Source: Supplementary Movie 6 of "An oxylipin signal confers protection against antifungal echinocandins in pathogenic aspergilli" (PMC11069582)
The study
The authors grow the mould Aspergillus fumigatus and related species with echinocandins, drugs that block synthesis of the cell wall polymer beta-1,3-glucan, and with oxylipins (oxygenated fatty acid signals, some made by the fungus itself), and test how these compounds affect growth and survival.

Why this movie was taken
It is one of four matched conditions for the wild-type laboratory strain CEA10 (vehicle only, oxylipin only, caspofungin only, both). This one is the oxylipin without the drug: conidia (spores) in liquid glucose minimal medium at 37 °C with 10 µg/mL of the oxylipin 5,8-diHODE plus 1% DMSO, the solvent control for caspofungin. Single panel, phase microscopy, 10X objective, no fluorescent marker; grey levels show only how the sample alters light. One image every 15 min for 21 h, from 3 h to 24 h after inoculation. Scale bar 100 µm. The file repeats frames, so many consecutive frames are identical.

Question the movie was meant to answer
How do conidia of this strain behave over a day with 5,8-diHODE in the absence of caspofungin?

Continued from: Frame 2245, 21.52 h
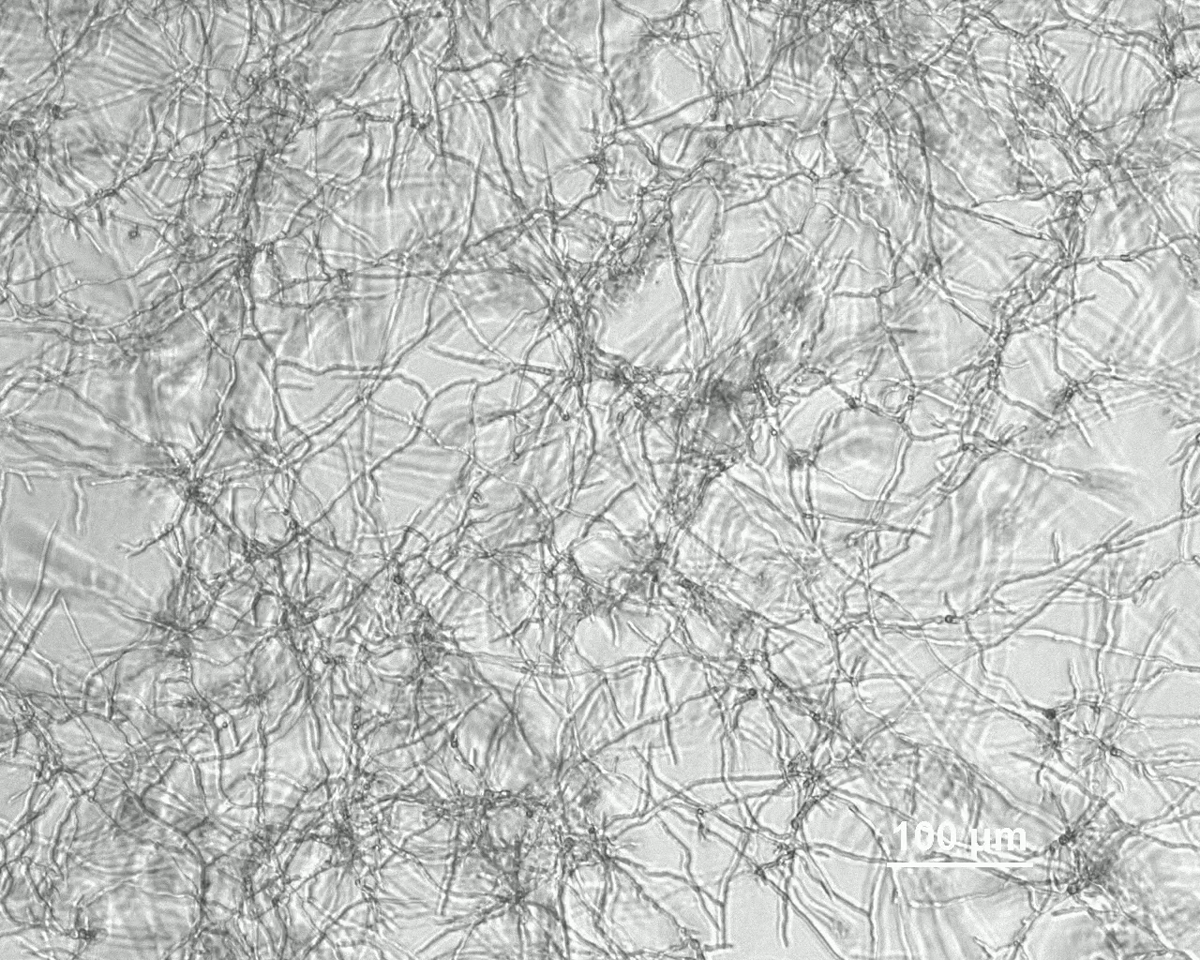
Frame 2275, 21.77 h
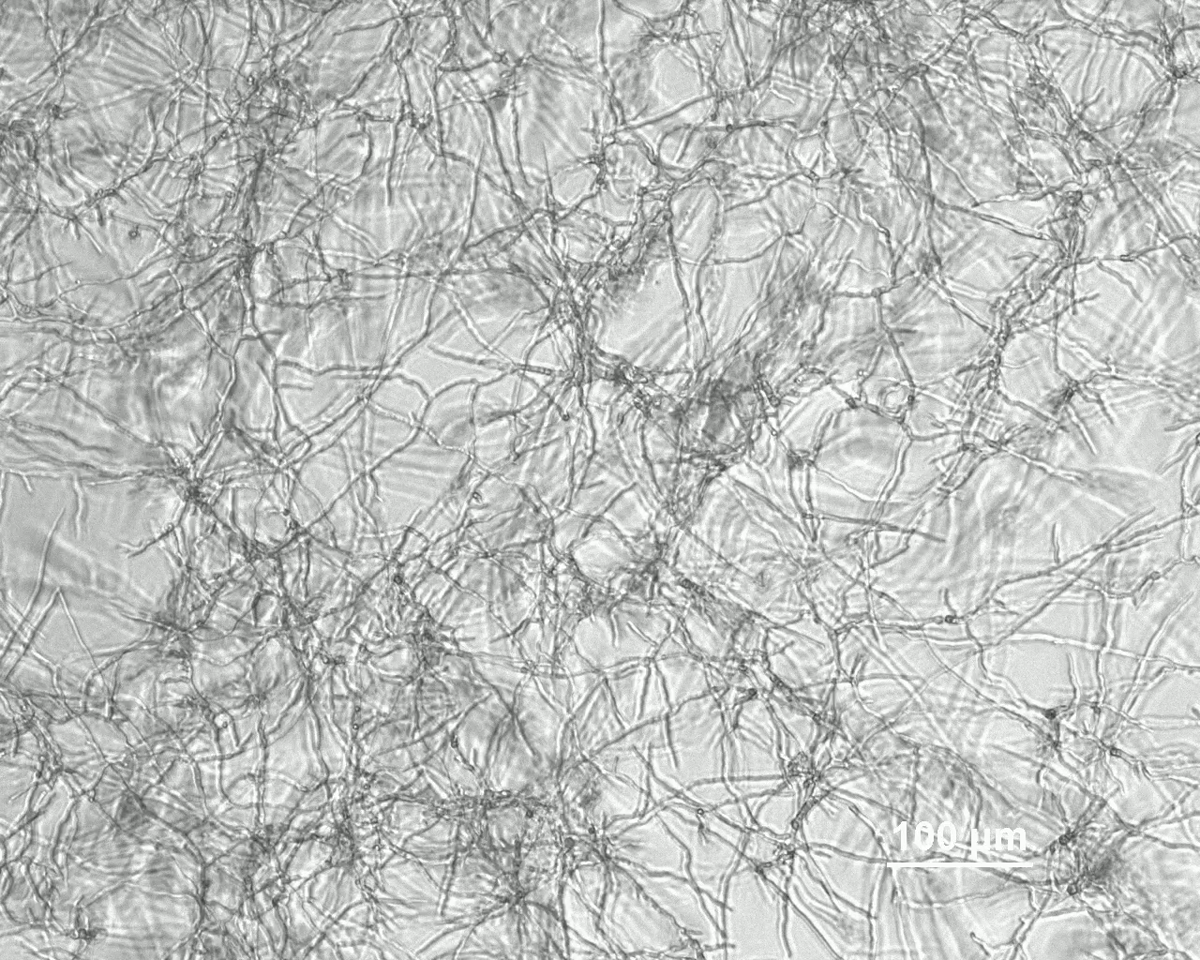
The mycelia are still extending, with growth concentrated in a few leading tips. All visible change comes in one imaging step at about 21.55 h, so the rest of the interval says nothing about growth. In the open patch right of centre, a straight hypha lengthens along its own axis by about 10 µm, and the pointed free end in the left-hand gap gains a similar amount. If that step is the usual 15 min, both run near 40 µm per hour: still brisk, but slower than the fastest hyphae at 20 h. Shorter branches beside the left-hand gap and in the lower centre barely move, continuing the unequal growth seen at 21.52 h and suggesting that only some apices are well supplied.

Near the small hyphal ring, an upright filament becomes sharper along its whole length at once, which points to a hypha shifting into focus, since tip growth would add length only at its end. The network otherwise keeps its outline, without visible bursting or collapse.

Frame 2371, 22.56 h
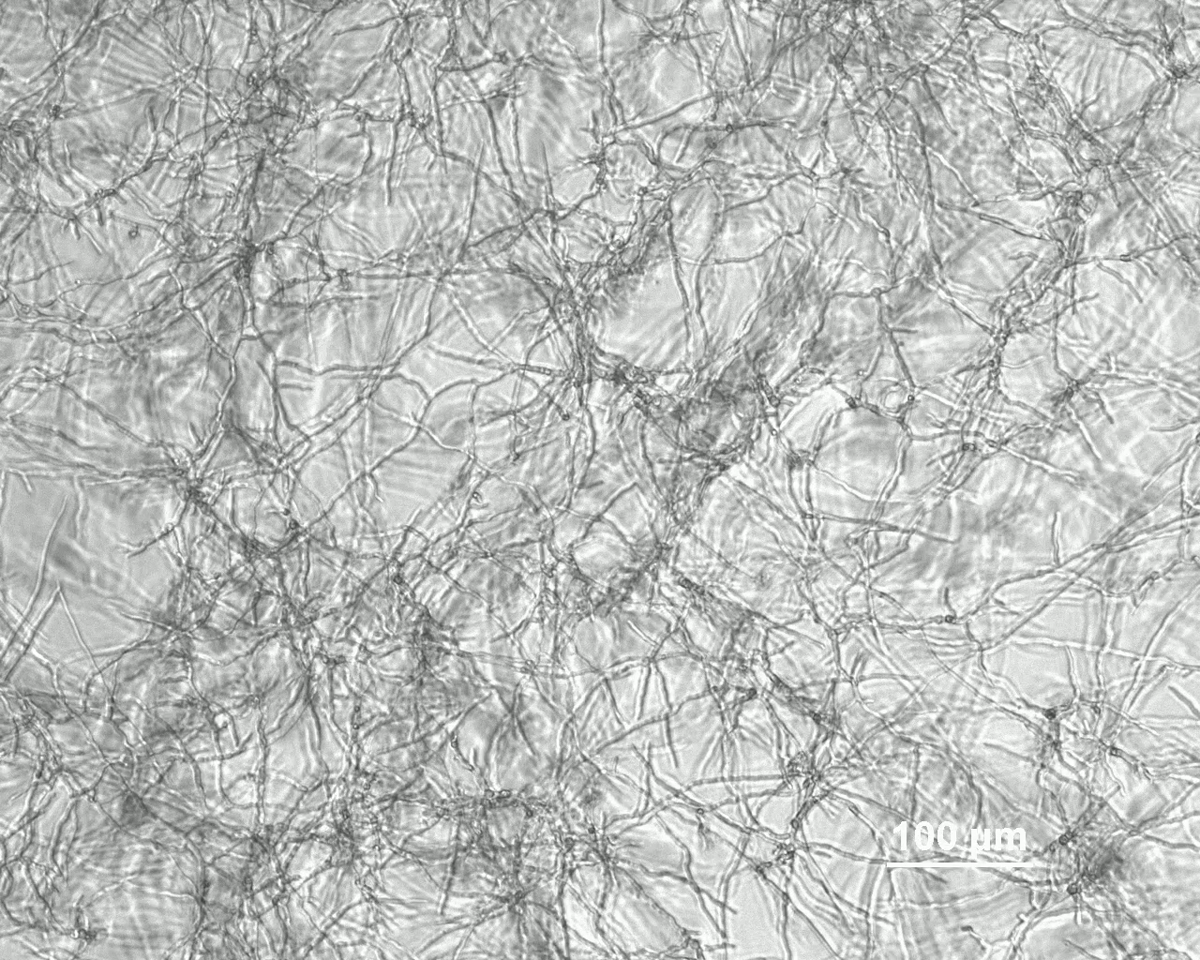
The lower hyphae are coming close to a halt, while haze still deepens above or below them. The straight hypha right of centre gains about 10 µm over four imaging steps, roughly an hour, but nearly all of it in the first two; by about 22.2 h its tip stays put. The pointed free end in the left-hand gap behaves the same way, adding about 10 µm and then stopping by about 22.2 h, although the space ahead of it in the focal plane is still open. Both tips had been growing near 40 µm per hour at 21.77 h, so this is a real slowdown within half an hour.

Two distant tips slowing together points to a shared cause, perhaps falling glucose or oxygen around the crowded hyphae, more than to collision; neither is measured, and the pattern could differ in the layers out of focus.

Haze spreads across the upper right and into the left-hand gap, while the main strands beneath keep their outlines, which favours a thickening mat over breakdown. No tip visibly bursts, and no widespread collapse appears with 5,8-diHODE alone.

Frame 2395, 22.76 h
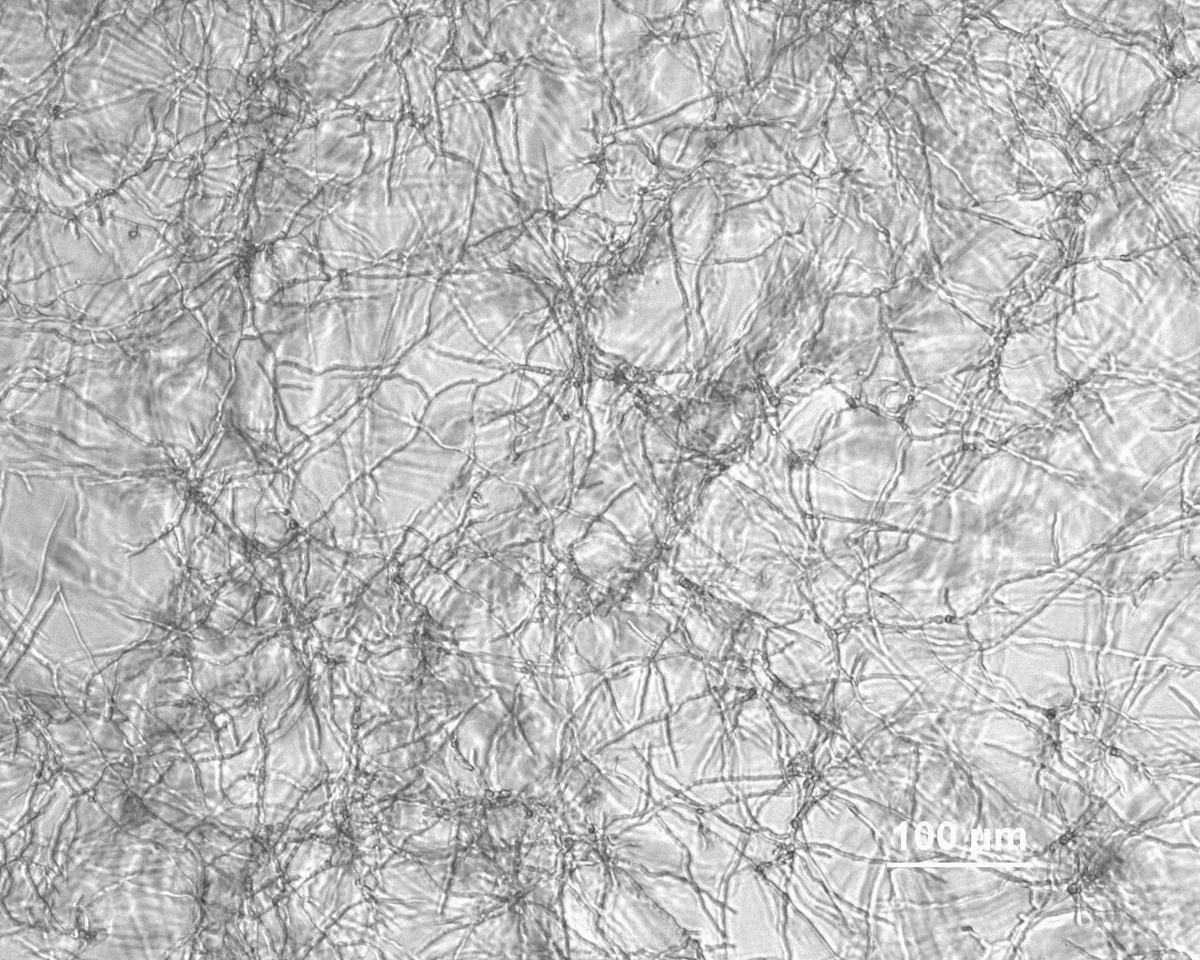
The mycelia show no measurable change over these 12 minutes. In-focus tips at the left-hand gap and right of centre keep their positions, and the blurred, probably loose filaments above or below them also hold their exact outlines. This is almost certainly one stored image repeated, as at 18.55 h: a biological pause would stop tips advancing but would not also freeze flexible hyphae suspended in liquid.

The interval therefore neither confirms nor weakens the halt of two in-focus tips seen by 22.56 h, or the possible glucose or oxygen depletion behind it. Those tips had almost stopped already, so a longer interval with new images is needed to tell slow creeping from a stop. It also adds no evidence about the effect of 5,8-diHODE on growth or survival.

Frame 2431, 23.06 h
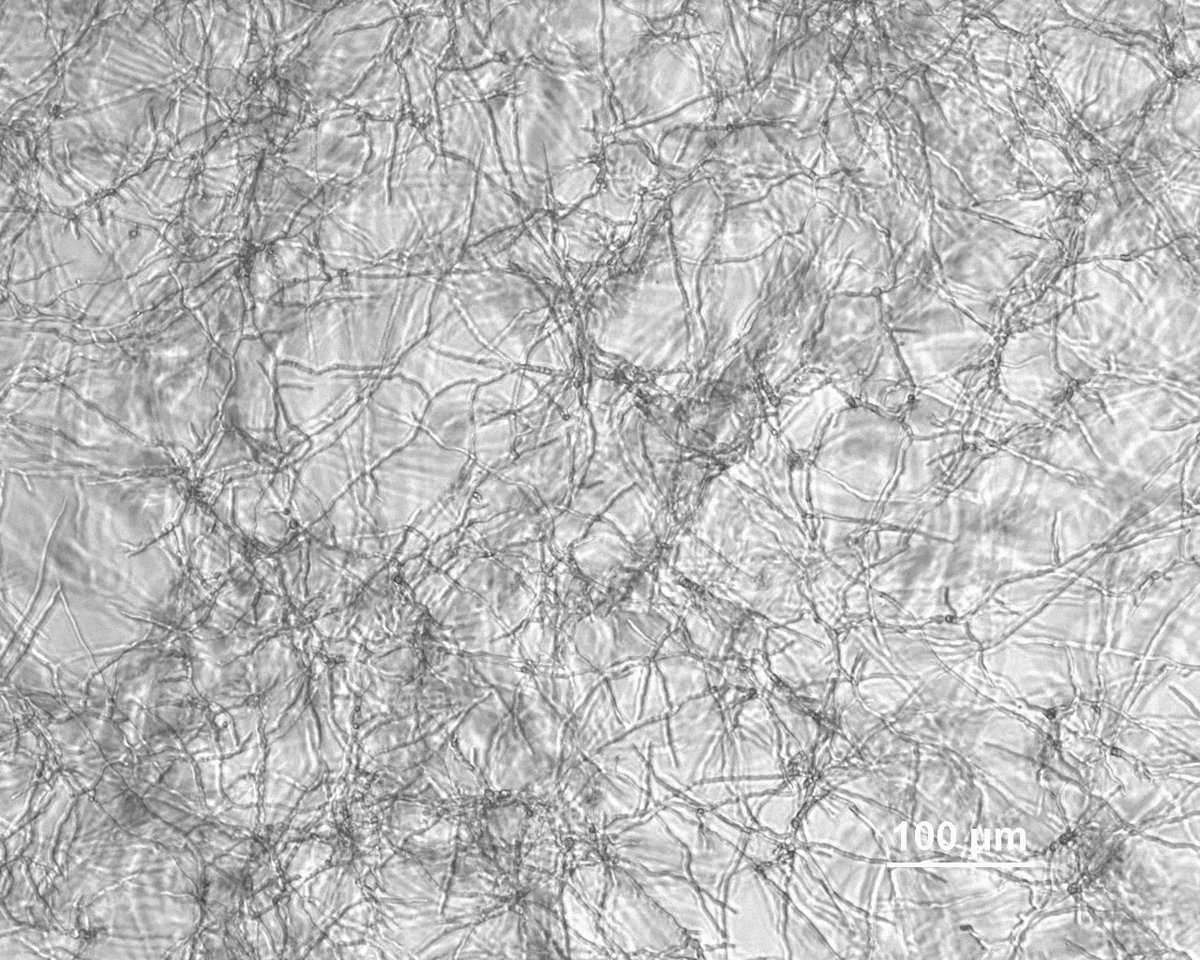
The mycelia still keep an intact lower network whose tips barely grow, while the hyphae layered above or below it continue to rearrange. Two new images fall in this interval, at about 22.8 and 23.06 h. Across both, the pointed free end in the left-hand gap, the straight hypha right of centre and the short upright branches near it move by no more than a few micrometres. Half an hour at 40 µm per hour would have added about 20 µm, so the halt seen at 22.56 h is holding.

The overlying haze does shift: in the left-hand gap a dark blurred patch spreads and loses definition, and diffuse filaments thicken near the lower-right hubs. Hyphae growing out of focus probably contribute, but drift of the flexible mat could do the same, so this is not a measure of new biomass.

The small hyphal ring blurs and looks less closed, probably through tilting, as adjoining hyphae persist. No tip visibly bursts and no strand collapses, so the network stays structurally intact with 5,8-diHODE alone.

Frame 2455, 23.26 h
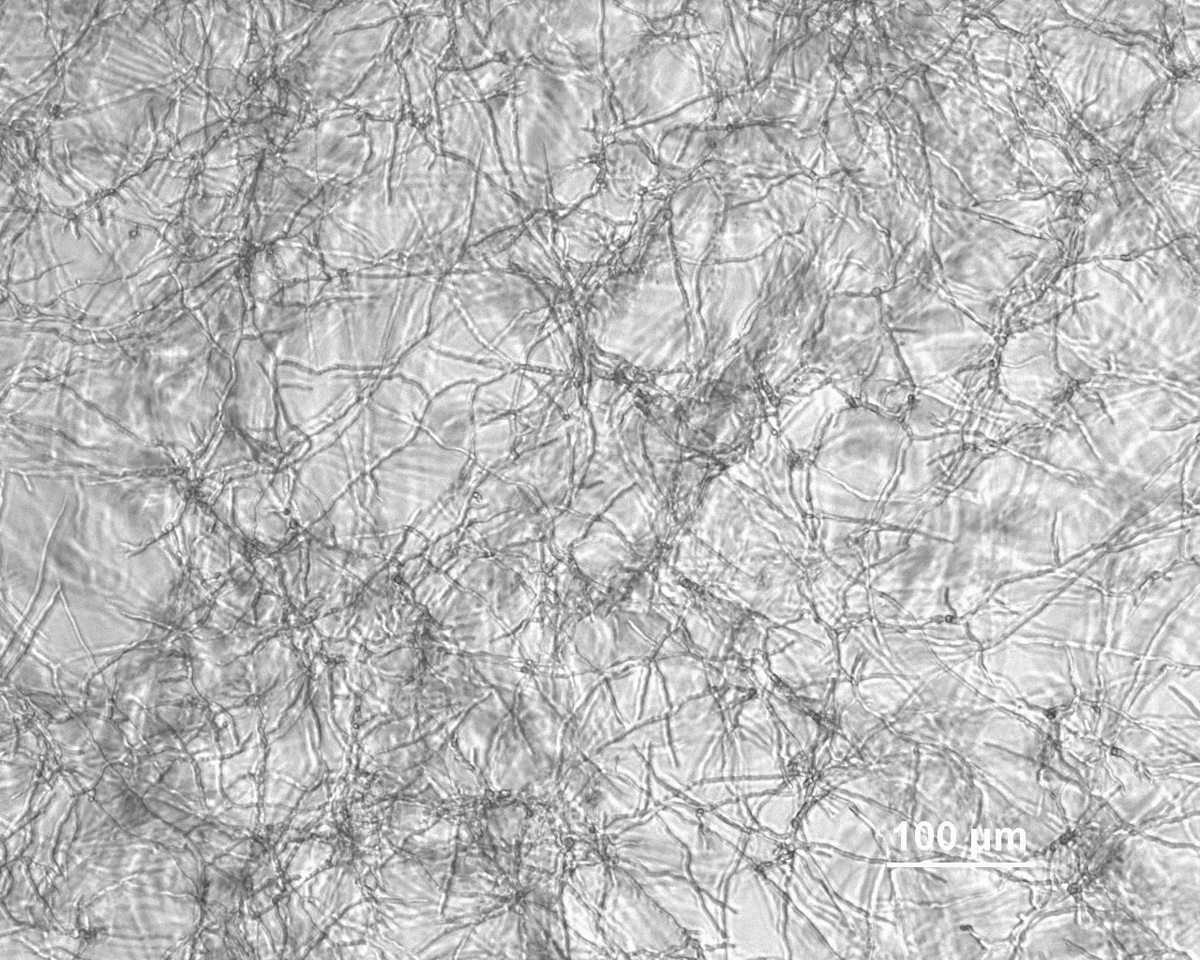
The mycelia show no measurable change over these 12 minutes. In-focus tips at the left-hand gap and the short upright branches right of centre keep their positions, and the blurred hyphae above or below them hold the same outlines, even though that layer had visibly rearranged in the 23.06 h step. As at 18.55 h and 22.76 h, this is almost certainly one stored image repeated, because a pause in tip growth would not also freeze a flexible mat in liquid.

The interval therefore cannot tell whether the lower tips are still creeping forward or have stopped, so possible glucose or oxygen depletion remains untested. It also gives no new information on survival: the absence of bursting or collapse here just repeats the 23.06 h observation, and adds nothing about 5,8-diHODE.

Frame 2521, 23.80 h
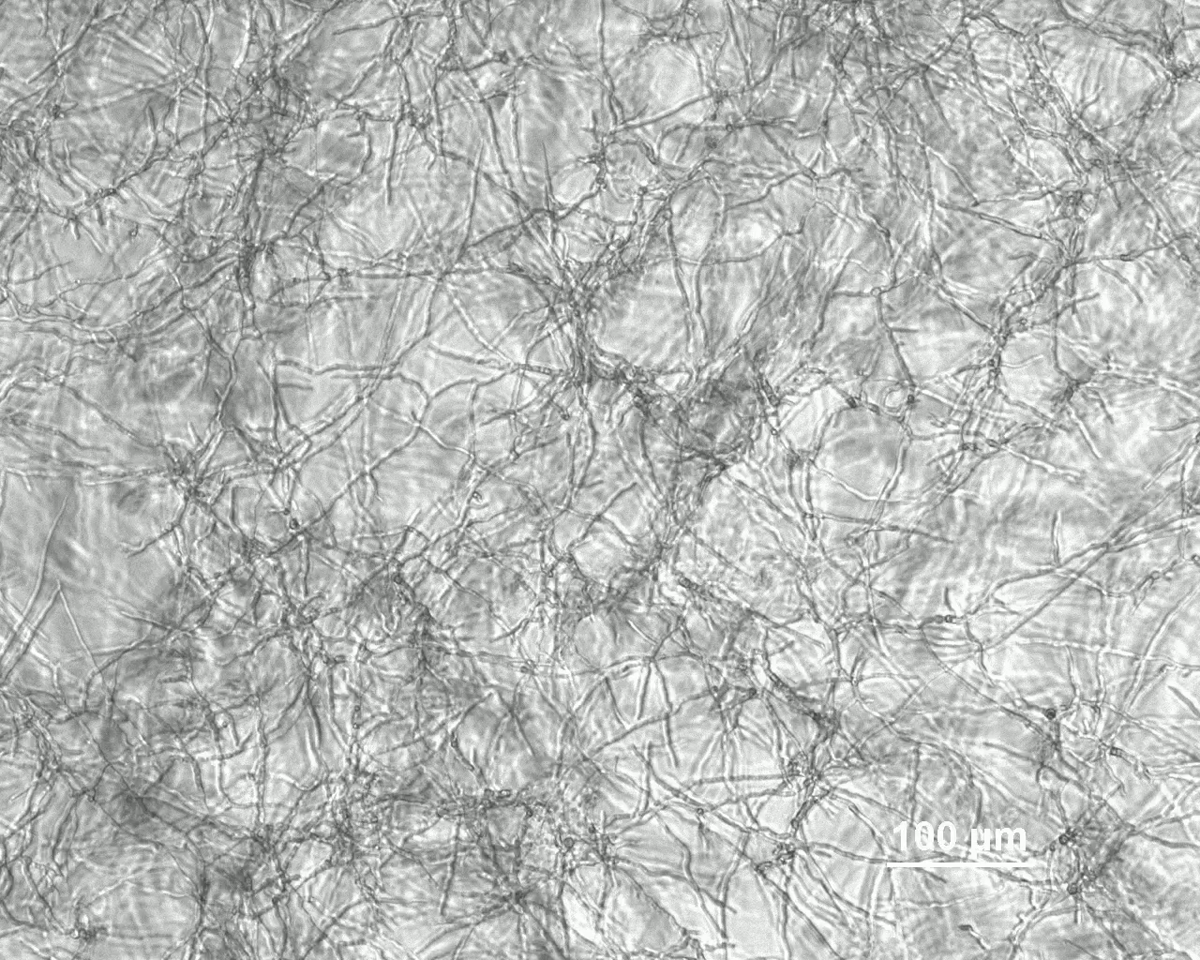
The lower network is still intact but barely extending, while the hyphae layered around it keep shifting. This interval holds three new images, so it tests slowing well. Over the three-quarters of an hour they span, the forked tip and pointed free end bordering the left-hand gap, and the upright branch right of centre, move no more than a few micrometres. At their earlier pace, leading tips would have gained 20 µm or more. These apices have therefore virtually stopped, perhaps because crowding has depleted glucose or oxygen, though some may be wedged against neighbours.

Elsewhere, a blurred patch in the left-hand gap darkens and then becomes more compact. A row of short parallel filaments beside the germling's spore body, already faintly visible at 23.06 h, sharpens as a whole. Its members do not lengthen from one end, so the row probably tilted into focus and is not new branching. The small ring looks more closed again, supporting the tilting explanation at 23.06 h.

No tip visibly bursts, so near 24 h 5,8-diHODE alone leaves a dense, structurally intact mycelium.

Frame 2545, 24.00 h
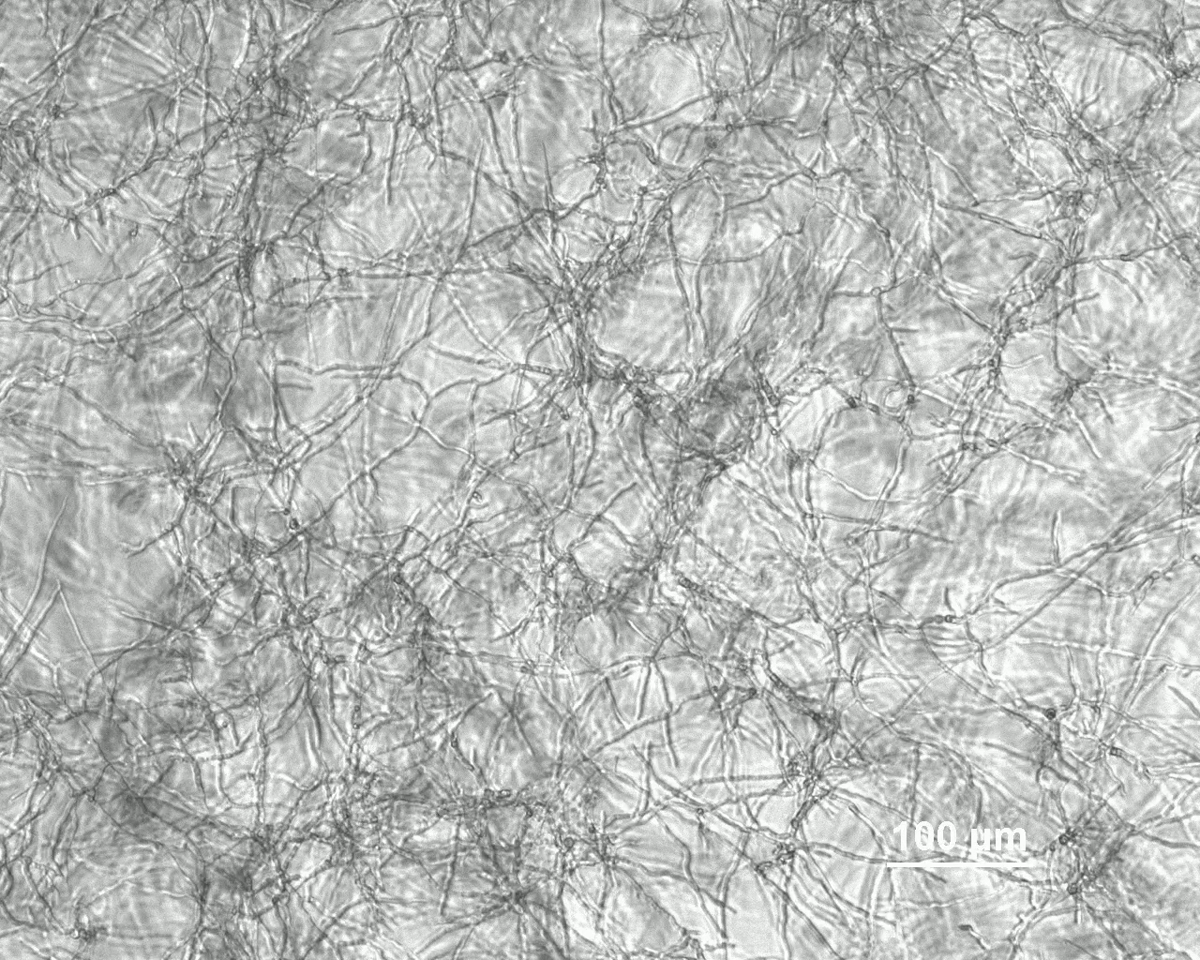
The mycelium shows no measurable change over these last 12 minutes. The tips bordering the left-hand gap, the comb of short filaments beside the right-hand hub and the blurred hyphae around them all keep the same positions and outlines. As before, this is almost certainly one stored image repeated, so the slowing seen at 23.80 h remains the latest real evidence on growth, and its cause is still unknown.

The movie therefore ends with a dense mat. With 5,8-diHODE but no caspofungin, nearly all the conidia germinated, their hyphae extended and branched, and no tip was seen to burst, which fits wall synthesis keeping pace with growth. An intact outline does not prove that every compartment is alive, and dense haze could hide local damage. Whether the oxylipin altered germination timing, branching or the late slowdown can be judged only against the vehicle movie.

